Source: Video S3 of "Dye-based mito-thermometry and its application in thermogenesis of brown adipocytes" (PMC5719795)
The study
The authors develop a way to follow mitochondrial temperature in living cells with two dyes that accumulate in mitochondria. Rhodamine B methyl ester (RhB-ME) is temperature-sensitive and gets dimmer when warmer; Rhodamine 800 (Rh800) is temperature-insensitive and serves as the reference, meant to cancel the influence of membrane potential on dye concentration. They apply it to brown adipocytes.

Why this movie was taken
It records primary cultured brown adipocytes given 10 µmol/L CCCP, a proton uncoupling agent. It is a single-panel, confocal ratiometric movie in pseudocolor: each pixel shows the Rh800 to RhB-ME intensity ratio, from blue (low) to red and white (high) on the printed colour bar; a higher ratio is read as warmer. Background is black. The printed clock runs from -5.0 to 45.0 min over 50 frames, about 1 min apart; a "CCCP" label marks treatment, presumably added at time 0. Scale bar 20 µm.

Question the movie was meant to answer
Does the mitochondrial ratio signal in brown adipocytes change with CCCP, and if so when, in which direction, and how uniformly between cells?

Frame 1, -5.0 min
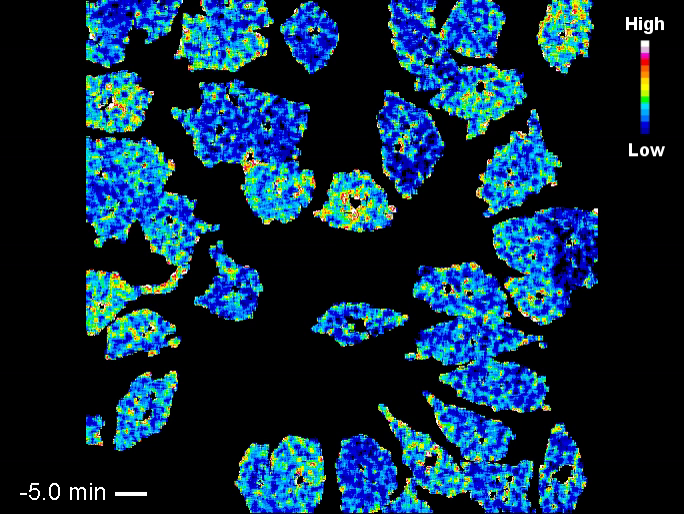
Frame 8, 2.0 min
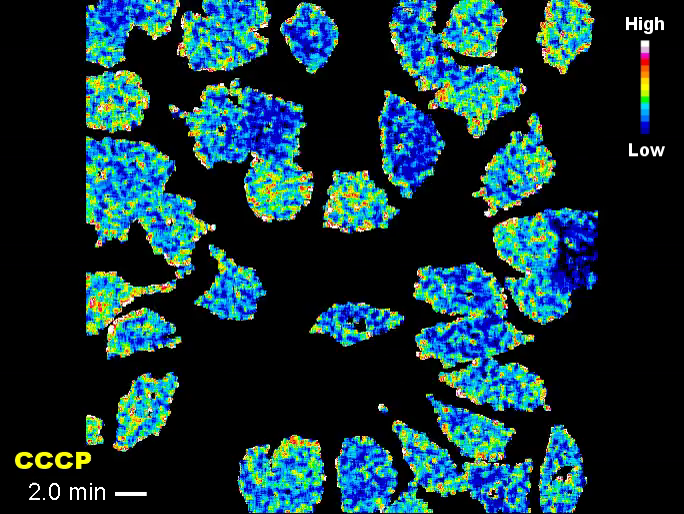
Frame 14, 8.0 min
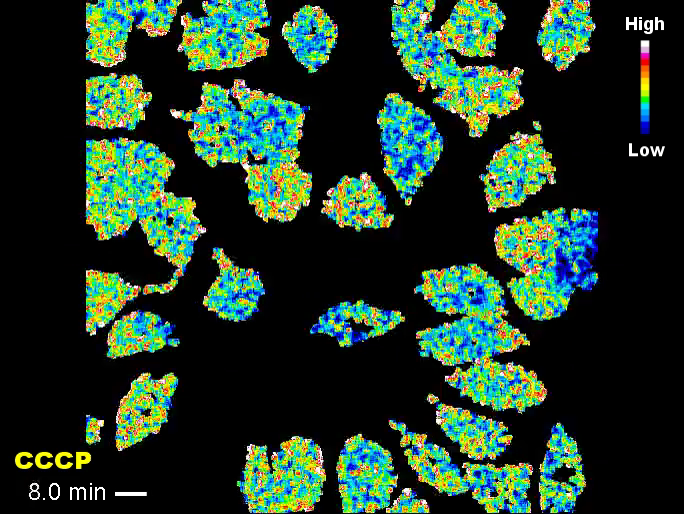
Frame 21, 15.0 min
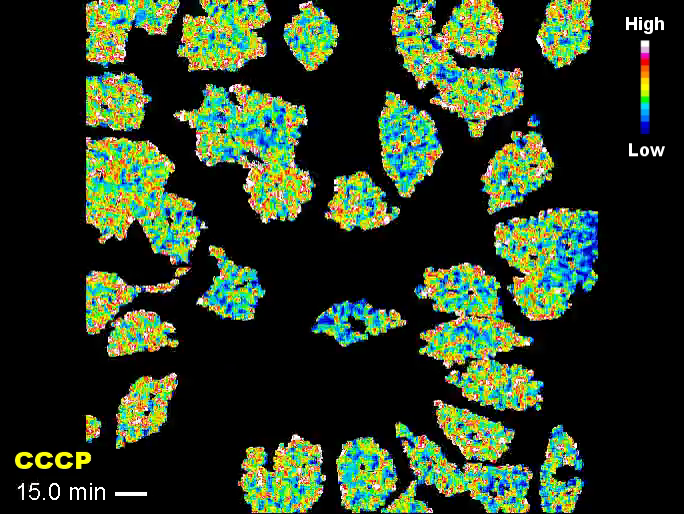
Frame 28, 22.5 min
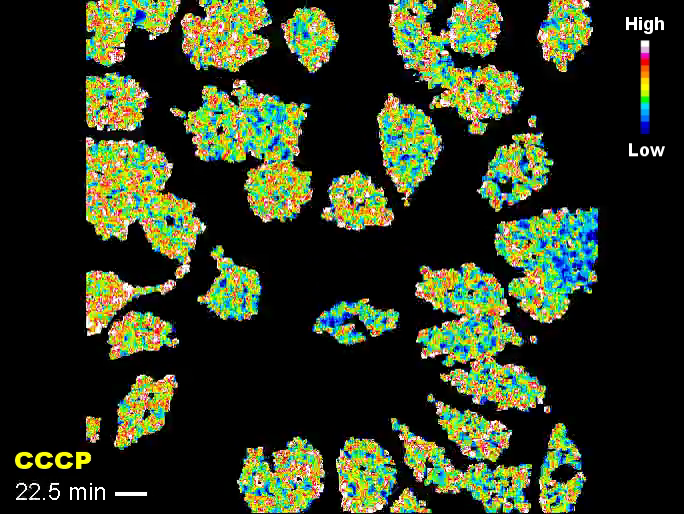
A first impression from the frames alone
Response delay appears to follow baseline: several of the lowest-ratio cells stay low for minutes after their neighbours rise. Seen: after CCCP several of the lowest-ratio cells remain low at 2-4 min while touching or nearby cells are already higher; most then climb, so they are delayed and not refractory. Known: CCCP is membrane-permeant, and concentrated rhodamine cations can self-quench in polarised mitochondria. Inference: a low Rh800/RhB-ME ratio may mark heavily loaded or strongly polarised mitochondria. There, released and dequenched RhB-ME would briefly offset the ratio rise and produce a lag with no delay in uncoupling. Slower respiratory activation is the alternative. The link between delay and baseline was judged by eye, not fitted.

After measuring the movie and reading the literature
Slow uncoupler responders are not only low-ratio cells
Some brown fat cells respond to the uncoupler a few minutes later than their neighbours, but the slow ones include both the dimmest and the brightest starters, and much of the apparent link to a low start comes from judging all cells against the same fixed colours.

Tests of the proposed cause come first because they cannot be run: raw CCCP channels, lower dye loads and a second CCCP field are not published. What follows concerns timing in one field of 34 cell regions.

The first reader saw several of the lowest-ratio brown adipocytes stay blue for minutes after CCCP while their neighbours rose. That is there. The four named cells reach 20% of their own rise at 3.8-5.4 min, against a median of 2.9 min in the other 30, though they were chosen by eye as late; touching cells E, F and Y need only 1.4-1.8 min. They then climb. The spread is reproducible between separate pixel halves of each cell (rho 0.63-0.78).

A general rule that low starters respond late is not supported. Over all 34 cells, onset is unrelated to baseline (rho 0.13, 0.00 and 0.07 by three measures), a test that detects a graded 3 min delay in 93% of trials but a 2 min delay in only 55%. Slow cells, with t20 above 4 min, number 3 of the 6 lowest, 4 of the 20 middle and 5 of the 8 highest.

Some evidence goes the other way. With the 8 highest cells set aside, the lowest 6 are later than the middle 20 (p=0.039 at t20, 0.033 at t35, 0.108 at t50). I made that split after looking, and against all other cells p is 0.12. A modest lag in low cells, with another at the high end, therefore remains possible.

Much of the impression comes from the display. The eye asks when a cell leaves blue, and a low cell has further to climb. If all cells followed one normalised curve, time to a fixed colour would correlate with baseline at -0.86 to -0.97; observed values are -0.73 to -0.83.

Dequenching has little support. A clear ratio drop at 1 min appears in 3 of 34 cells, all high-ratio, and in none of the 6 lowest. Loading was 20 nmol/L. In the norepinephrine channels both dyes brighten early, RhB-ME slightly more, and among 12 responders onset is unrelated to ratio or RhB-ME brightness.

The source paper shows this field (Fig 3H-I) but plots only pooled, self-normalised means (Figs 3J, 4B). The nearest paper opened, PMC9449420, describes single-cell CCCP responses as homogeneous.

Seen: real timing differences in one field. Inferred: the baseline link is mostly a colour-threshold effect. Untested: their cause.

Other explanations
1. Real lag at both baseline extremes, or in low cells relative to middle ones (about 25%). For: low 6 vs middle 20 p=0.039; distance from middle rank vs t20 rho=0.45, p=0.007; Kruskal p=0.044. Against: groups chosen after looking, one field; high 8 vs middle 20 only p=0.063; t50 low vs middle p=0.108.

2. Dequenching of RhB-ME in low-ratio cells (about 4%, as the cause). Needs raw CCCP channels and low-dye runs; neither exists in print. For: in the NE movie low ratio tends to go with bright RhB-ME, weakly (rho=-0.33, p=0.07). Against: at 1 min, ratio drops over 2 SD occur in 3 of 34 cells (K, R, Z), all in the high-baseline group, 0 of 6 low cells. Dye was 20 nmol/L, low for quenching (established knowledge). In the NE movie both dyes brighten early, RhB-ME +11%, Rh800 +8%; the slightly larger RhB-ME rise, with a 3.5% ratio dip, is weakly in its favour.

3. Slower respiratory activation in low cells (about 3%). Needs respiration per cell; not available. Fold rise at 2-4 min is larger in low cells (rho=-0.50 with separate halves, p=0.002), but the absolute rise is not related to baseline (rho=-0.17, p=0.32), and fold favours low starters if the rises are similar.

4. CCCP arrival gradient (about 2%): t20 vs x, y rho -0.03, -0.11.

5. Drift or focus (about 1%): no drift; coverage changes smoothly, 0.443-0.439 over frames 6-8.

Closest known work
Nearest opened: PMC9449420 (text; figures not viewed). Same laboratory, TMRM/Rh800, brown adipocytes, 5 uM CCCP; Fig 4D and 4G are captioned as single-cell traces of 41 cells, response called homogeneous. Differs: other dye; no onset or baseline analysis in the passages read. Left as new: only onset ranking against baseline, which fails as a general rule here.
PMC5680398 (opened in passages): same RhB-ME/Rh800 assay; NE subpopulations; thermogenic ratio against potential change r=-0.73, n=150. Differs: NE and response size, not delay.
PMC10627182 (opened in passages): FCCP dynamics of TMRM and a far-red dye. No baseline-delay analysis in the passages read.
PMC3587568 (search result only): micromolar TMRM in neurons; much higher loading.

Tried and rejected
Over all 34 cells, piecewise onset, t20, t35, t50 and log t20 (rho 0.18, p=0.31), with black pixels excluded or kept, gave no baseline relation. A fixed +1 level gave the opposite sign (rho=0.27, p=0.12); 25% fold gave rho=0.56, high cells later, because of its baseline denominator. Subsets, done last: low lag appears without the 8 highest cells, post hoc, so not claimed as established but not dismissed. The frame-7 dip predicted t20 (rho=-0.60), but the two share pixels and early frames; separate halves and later thresholds gave -0.24 (t35) and -0.33 (t50, p=0.06). Rise amplitude did not explain t20 (rho=-0.10). In the NE movie, low-ratio cells were more often non-responders (median ratio 0.49 vs 0.56, p=0.04), which concerns size. My earlier draft put 85% on the display explanation; a check lowered it.

